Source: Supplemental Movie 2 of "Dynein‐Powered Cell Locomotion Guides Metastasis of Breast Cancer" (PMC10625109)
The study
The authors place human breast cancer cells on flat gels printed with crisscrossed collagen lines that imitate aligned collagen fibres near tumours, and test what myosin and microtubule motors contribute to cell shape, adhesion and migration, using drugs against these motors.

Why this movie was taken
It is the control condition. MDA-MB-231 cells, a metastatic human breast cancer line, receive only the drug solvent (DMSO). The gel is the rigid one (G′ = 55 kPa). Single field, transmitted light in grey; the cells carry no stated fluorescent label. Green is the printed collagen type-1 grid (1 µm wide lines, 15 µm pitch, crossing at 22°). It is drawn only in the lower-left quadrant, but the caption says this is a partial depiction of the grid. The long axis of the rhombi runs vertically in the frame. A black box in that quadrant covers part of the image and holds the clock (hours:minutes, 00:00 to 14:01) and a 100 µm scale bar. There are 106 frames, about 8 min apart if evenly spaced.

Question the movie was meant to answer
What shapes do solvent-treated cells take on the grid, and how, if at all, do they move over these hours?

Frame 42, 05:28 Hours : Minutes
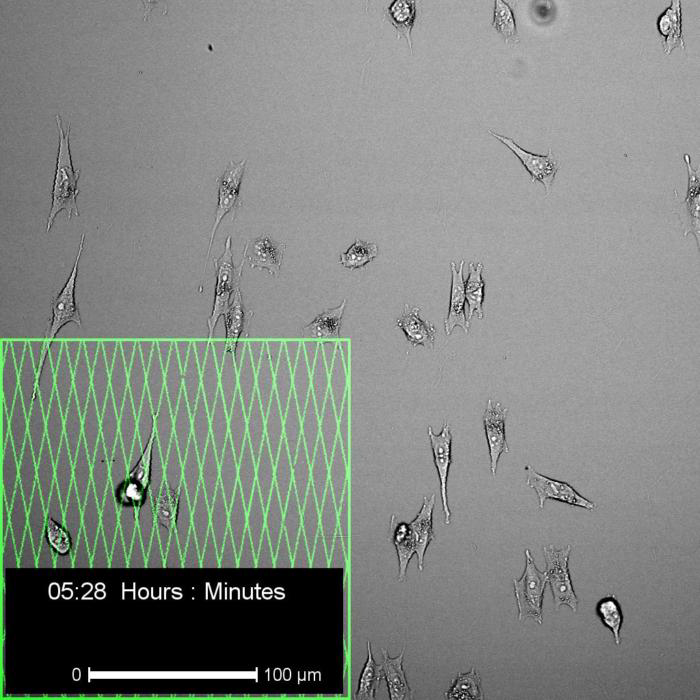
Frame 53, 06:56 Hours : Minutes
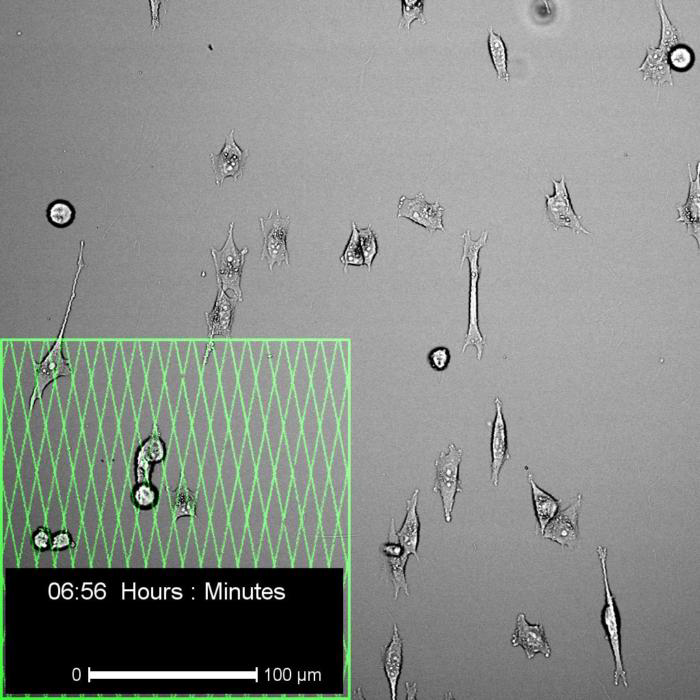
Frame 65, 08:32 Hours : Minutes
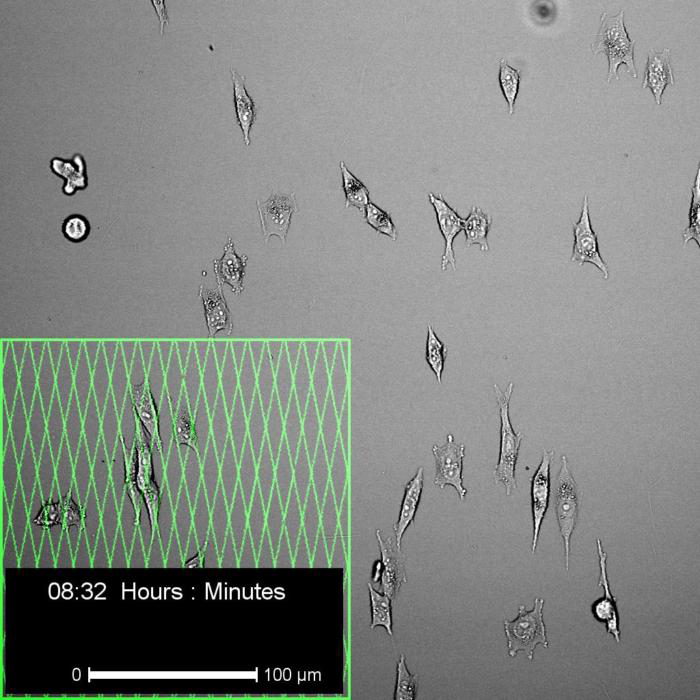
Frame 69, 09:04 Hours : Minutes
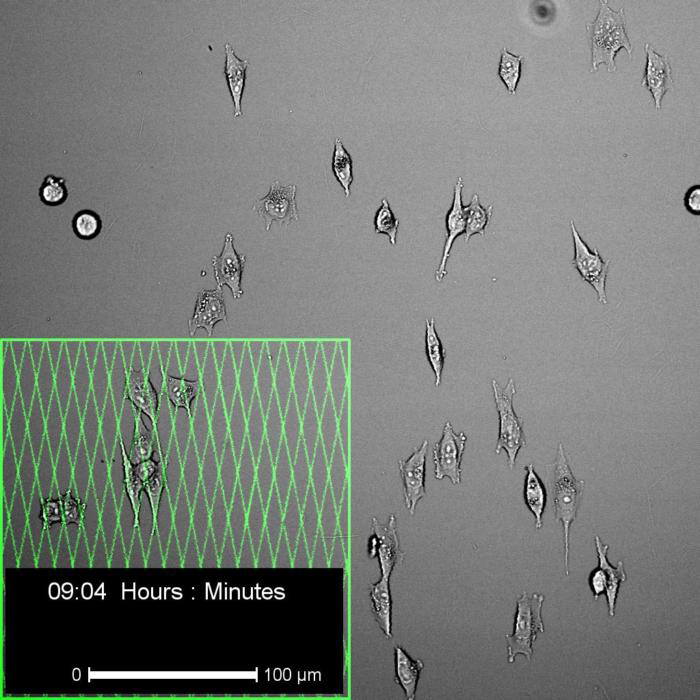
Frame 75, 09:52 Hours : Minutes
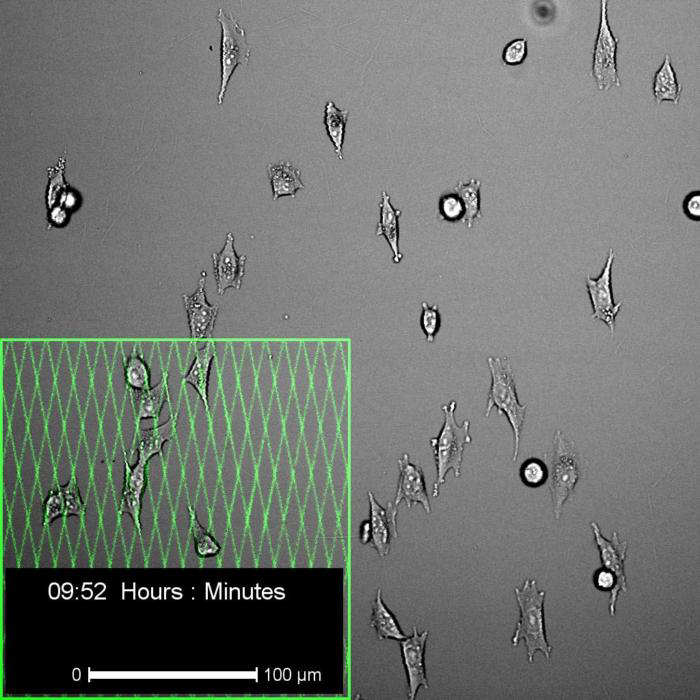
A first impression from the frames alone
A cell stays round for about 1.5 hours or more, turns multi-lobed, and apparently respreads as one cell. Frames show a smooth sphere from 06:40-06:48, joined by a second sphere at 08:00-08:24. By 08:32 the upper one has three or four lobes, is still lobed at 08:48, and respreads as a spindle near 09:36. The lower sphere divides. If the spheres kept their order, the earlier-rounded cell never made two stable daughters. Inference: multipolar or failed cytokinesis, mitotic slippage with blebbing, or non-mitotic blebbing after detachment. The notes leave the two identities uncertain.

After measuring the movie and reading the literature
A dividing cancer cell appears to re-merge
In a solvent-treated control dish, one breast cancer cell rounded up as if to divide for nearly two hours, pinched into three or four lobes for about 20 minutes, then became a single ball again and spread out as one living cell.

What cannot be tested comes first: the movie has no DNA or spindle label, so the mechanism below is inferred, and the clear event is a single cell.

A cell that means to divide lets go of its surroundings and becomes a ball; its chromosomes line up as a plate, and one furrow cuts it in two. In this control movie one MDA-MB-231 cell seems to start that programme and not finish it. Of 11 rounding events viewed close up it is the only clear case; six end in two bodies, and four are cut off, confounded or ambiguous.

The cell is a spindle until frame 50 and a ball at frame 51. It stays round for 112 minutes, with paired dark bars inside, like a metaphase plate seen edge-on, for much of that time. At frame 65 it throws out four projections; at frames 66-67 it is three bodies parted by clefts; at frame 68 it is one body with blebs. Outline solidity falls from 0.97 to 0.87 and returns to 0.96, and the later ball projects about as much area as the earlier one, 697 and 687 px, falling to 644 as it attaches. It then spreads and lives as one cell for over four hours.

Could two balls have changed places? Both drift between frames 61 and 64. The shorter paths favour the order being kept; size agrees but varies as much within one ball, and the plate comes and goes with tumbling. The second ball divides into two cells after 88 minutes, so drifting alone does not cause failure.

Best reading: an attempted, perhaps multipolar, cytokinesis that regressed. Slippage with heavy blebbing is the main rival, and the rounding, longest of nine timed (others about 24 to 104 minutes), fits either. A dying cell is unlikely: one nearby looks different and never respreads.

A cell cut by the right edge passes through similar stages; another becomes lobed then round but its fate is hidden. Soft-gel control crops showed none; lobed balls under blebbistatin are expected from the drug.

Keyword search of the paper and supplement, and Figs 2 and 3, show no such division; supplementary figure pages were not viewed. Cytokinesis failure yielding polyploid cells is known, and this line often carries extra centrosomes. What is left is one more instance, on a collagen grid. Whether such lines raise the rate is untested.

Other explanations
1. Mitotic slippage or exit with violent cortical blebbing and no true furrow. For: 112 min is the longest rounding among the nine timed here; the others run from about 24-32 min to 96-104 min; blebby surface f68-71. Against: deep clefts between large bodies at f66-67. About 23%.

2. Bipolar anaphase with unstable poles (shape oscillation) in a loosely attached cell, then furrow regression. For: both spheres drift before lobing. Against: four projections, not two. About 10%; also a failed division.

3. Sphere swap: the lobed cell is B, 32 min after rounding, and A divides after 168 min. Against: path length, with weak support from size. About 7%. The 112 min would be wrong; a lobed cell would still end as one.

4. Non-mitotic detachment or dying cell. Against: plate-like bars, over 4 h of survival. A shrunken, blebbing cell near (395,265) that never respreads through f101 shows a failing cell here. About 3%.

5. Two daughters stacked to look like one. Plausible elsewhere in this movie: (617,610) and the top cell f15-32. For A, disfavoured by a single outline for 4 h. About 2%.

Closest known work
Nearest opened: PMC6721694. Time-lapse of heat-stressed MGC-803 and MCF-7 cells with slippage, cytokinesis failure and multipolar division giving polyploid cells; calls slippage spontaneous but rare, with 98-99% of control mitotic cells dividing normally. Same kind of event, other cell lines and cause. What is left as new is only one unlabelled instance in MDA-MB-231 on a collagen grid.

PMC12121739 (opened): about 35% of MDA-MB-231 cells have extra centrosomes; multipolar spindles rise when clustering is lost; retraction-fibre adhesion matters less than in HeLa. Same line and a possible cause; the passages read do not follow this outcome live on a grid.
PMC4571092 (opened): fibroblasts on soft gels (1.6 kPa) fail cytokinesis by late bridge regression (about 23%) but succeed on hard gels (34 kPa). Here the gel is rigid, the cell cancerous, the failure early and multi-lobed.
PMC2289843 (opened): chromosome segregation and checkpoint bypass in multipolar mitoses of human cancer cells; not this outcome.
Abstract only: PMC6702736, detached fibroblasts, some binucleate; PMC9957731, restitution multipolar endomitosis in polyploid giant cells.

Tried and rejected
Sphere swap: tested by path length, area and plate texture; only path length discriminates well; disfavoured, not excluded.
Nucleus counting in the respread cell: several bright bodies, but nuclei cannot be identified.
Top cell f15-32 and (617,610) f38-64: rejected as clear failures because one daughter may lie on the other.
Cell (456,213): lobed f76-79, then one sphere; a second body appears at f105 when its neighbour disappears, so its fate is confounded.
Floating doublet near (520,540), f81-95: arrives already two-lobed; not counted.
Failure rate: not given; too few readable fates. The round-cell tracker breaks when spheres drift and only located events.
Movie 3 as replication: rejected, because blebbistatin blocks furrowing.
A rise in mitosis length late in the movie: rejected; a mid-movie division took about 32 min.

